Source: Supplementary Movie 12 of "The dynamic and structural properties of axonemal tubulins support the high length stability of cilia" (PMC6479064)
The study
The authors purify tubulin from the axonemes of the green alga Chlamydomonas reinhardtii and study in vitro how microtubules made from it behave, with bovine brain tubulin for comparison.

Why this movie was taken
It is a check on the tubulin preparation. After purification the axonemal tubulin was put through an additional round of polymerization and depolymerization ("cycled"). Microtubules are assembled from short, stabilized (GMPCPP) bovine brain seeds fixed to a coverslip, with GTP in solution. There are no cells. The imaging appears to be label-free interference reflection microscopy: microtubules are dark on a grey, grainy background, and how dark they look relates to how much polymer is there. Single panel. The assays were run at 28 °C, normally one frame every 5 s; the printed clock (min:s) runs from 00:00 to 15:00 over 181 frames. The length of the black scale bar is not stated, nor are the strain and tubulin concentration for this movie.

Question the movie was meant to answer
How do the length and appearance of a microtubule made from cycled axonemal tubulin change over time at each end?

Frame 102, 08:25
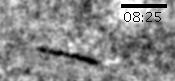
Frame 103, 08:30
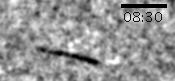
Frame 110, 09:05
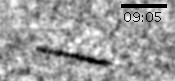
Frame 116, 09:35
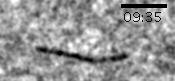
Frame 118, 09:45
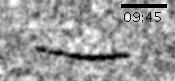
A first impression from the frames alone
Pale tip leaves the dark front at a sharp angle, then straightens within about 10-20 s. Seen: at 09:25 the dark front ends in a slightly swollen knob, and a thinner, paler tip turns up from it at a few tens of degrees. By 09:35 the dark filament reaches about that position, and by 09:45 the kink has opened into a smooth arc. Known: complete microtubules are stiff, so a sharp turn within less than a micrometre (if the bar is 3 µm) is unlikely from thermal bending. Inference: this is the clearest sign of a curved, incomplete protofilament sheet that straightens as it closes. The knob could be the closing zone or curled protofilaments seen in overlap.

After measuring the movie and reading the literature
Bent, pale microtubule tip straightens within seconds
In one microtubule made from algal-flagellum tubulin a pale, bent tip straightens in about 20 s, a behaviour its authors already describe, but here the stretch just behind the tip had already been showing reversed (bright) contrast in 28 of the 40 frames from clock 05:45 to 09:00, so its paleness could partly reflect height above the glass and not only missing protofilaments.

First, what could not be shown. This event has no height channel, no protofilament count and one frame per 5 s, so its cause is untested. Two automated comparisons with other movies failed: one scored the bovine control positive in 161 of 181 frames, the other missed the bright stretch plainly visible in this movie. Cross-movie statements rest on viewing.

What is seen. Microtubules from Chlamydomonas axonemal tubulin are reported to carry dim, curved tips, read as open protofilament sheets. The moment picked by the first reader is real. After removing static grain, a pale tip leaves the shaft at 38 degrees in frame 111, falls to 29 at frame 114 and 22 at 115, and reaches zero within error at 116; its contrast rises from 0.37-0.63 of the shaft to about 0.7-0.9. Both sides move: the tip rotates by 22 degrees, the shaft by 10, and the shaft also shifts sideways about six pixels.

What the still frames hid. The stretch just behind, covered by the dark front at frame 111, was not empty before. It was brighter than background in 28 of 40 frames from 70 to 109, dark in 7 and neutral in 5; the base of the later pale tip was bright in 10 of 10 frames from 101 to 110. Fewer protofilaments would weaken interference contrast; reversing it is what height above the glass does (established optics). I infer that this stretch was already grown and lifted, and that part of the fast advance is landing. Paleness is therefore an ambiguous sign of missing protofilaments.

What speaks against this. Before reversal the stretch was only dim dark, and in frames 79-80 it reached 26-57% of full darkness, which a sheet with few protofilaments would also give. The outermost part of the pale tip never turned clearly bright, and evidence that it existed before frame 111 is weak (8 of 30 frames above 2 SD, none above 3). The bend is sharp for a closed tube unless pinned. Dim curved tips recur in 2 of 3 other axonemal interference movies opened and in none of 4 bovine filaments over 8 frames. A partly open segment that lifts and lands fits best; neither part is proven.

Novelty. None in the core finding: the paper says tips 'darkened as they straightened', models it in Fig. 5, measures tips in Supplementary Fig. 5 and cites this movie. A reviewer raised out-of-plane bending. Kinesin-5 also yields curved ends that straighten. What is left is a caution for this one filament: check height independently before reading dimness as protofilament number.

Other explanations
1. Authors'/first reader's reading alone (sheet gains protofilaments and closes, no height effect): about 20%. For: bend, dimness, TEM sheets in Fig. 4c, repeats. Against: does not explain reversed sign in 28 of 40 frames.
2. Complete tube tilted off the surface, bent because its end is pinned or snagged (reviewer 2's worry): about 25%. For: reversed sign, sideways snap of the shaft. Against: sharp bend; dim dark values before inversion and at frames 79-80.
3. Static background or blur: <3%; survives background subtraction; blur taper about 4 px at frame 116 versus 8-10 px dim tail at 112-114.
4. Separate short filament joining the end: about 5%; the bright stretch looks continuous with the shaft.
Percentages for 1 and 2 are the single-cause versions; the remainder is the mixed reading.

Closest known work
Nearest: PMC6479064 (opened; source): same phenomenon, same interpretation, this movie cited. Left over: only the reversed contrast in this one filament, as a caveat.
PMC4600729 (opened, passages): curved plus ends that straighten as they join the lattice; needs kinesin-5 (34 of 47 vs 0 of 38).
PMC7387542 (opened, passages): cryo-tomography of growing tips with curved protofilaments and modelling; microtubules nucleated from axonemes; no light-microscopy straightening in the passages read, 25-50 nm figure bars.
PMC11451753 (opened, word search): IRM of microtubules; no height-reversal passage found.
Not opened (abstract openings only): PMC3243706 sheet-to-tube model; PMC12146719 clustered bent protofilaments; PMC6510761 microtubule height by fluorescence interference contrast.

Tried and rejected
Cross-movie automation FAILED. Bright-blob count: main 28/181, movie 3 26/181, movie 1 38/181, movie 11 174/241, and the bovine control 161/181. The control came out positive; filaments in the template (median of frames 1-25) are a likely confound, so it does not discriminate. A raw-frame version gave 0/181 frames above 5 SD in the main movie, missing the bright stretch visible there, so its results are void too. Bovine absence therefore rests on 8 frames by eye.
Artefacts checked and rejected: drift, duplicates, static grain. Protofilament counting not attempted (unknown height, clipping). Scale is assumed: bar unlabelled. My first draft said the tip end stayed put and frame 79 alone was dark; checks contradict both and they are withdrawn.

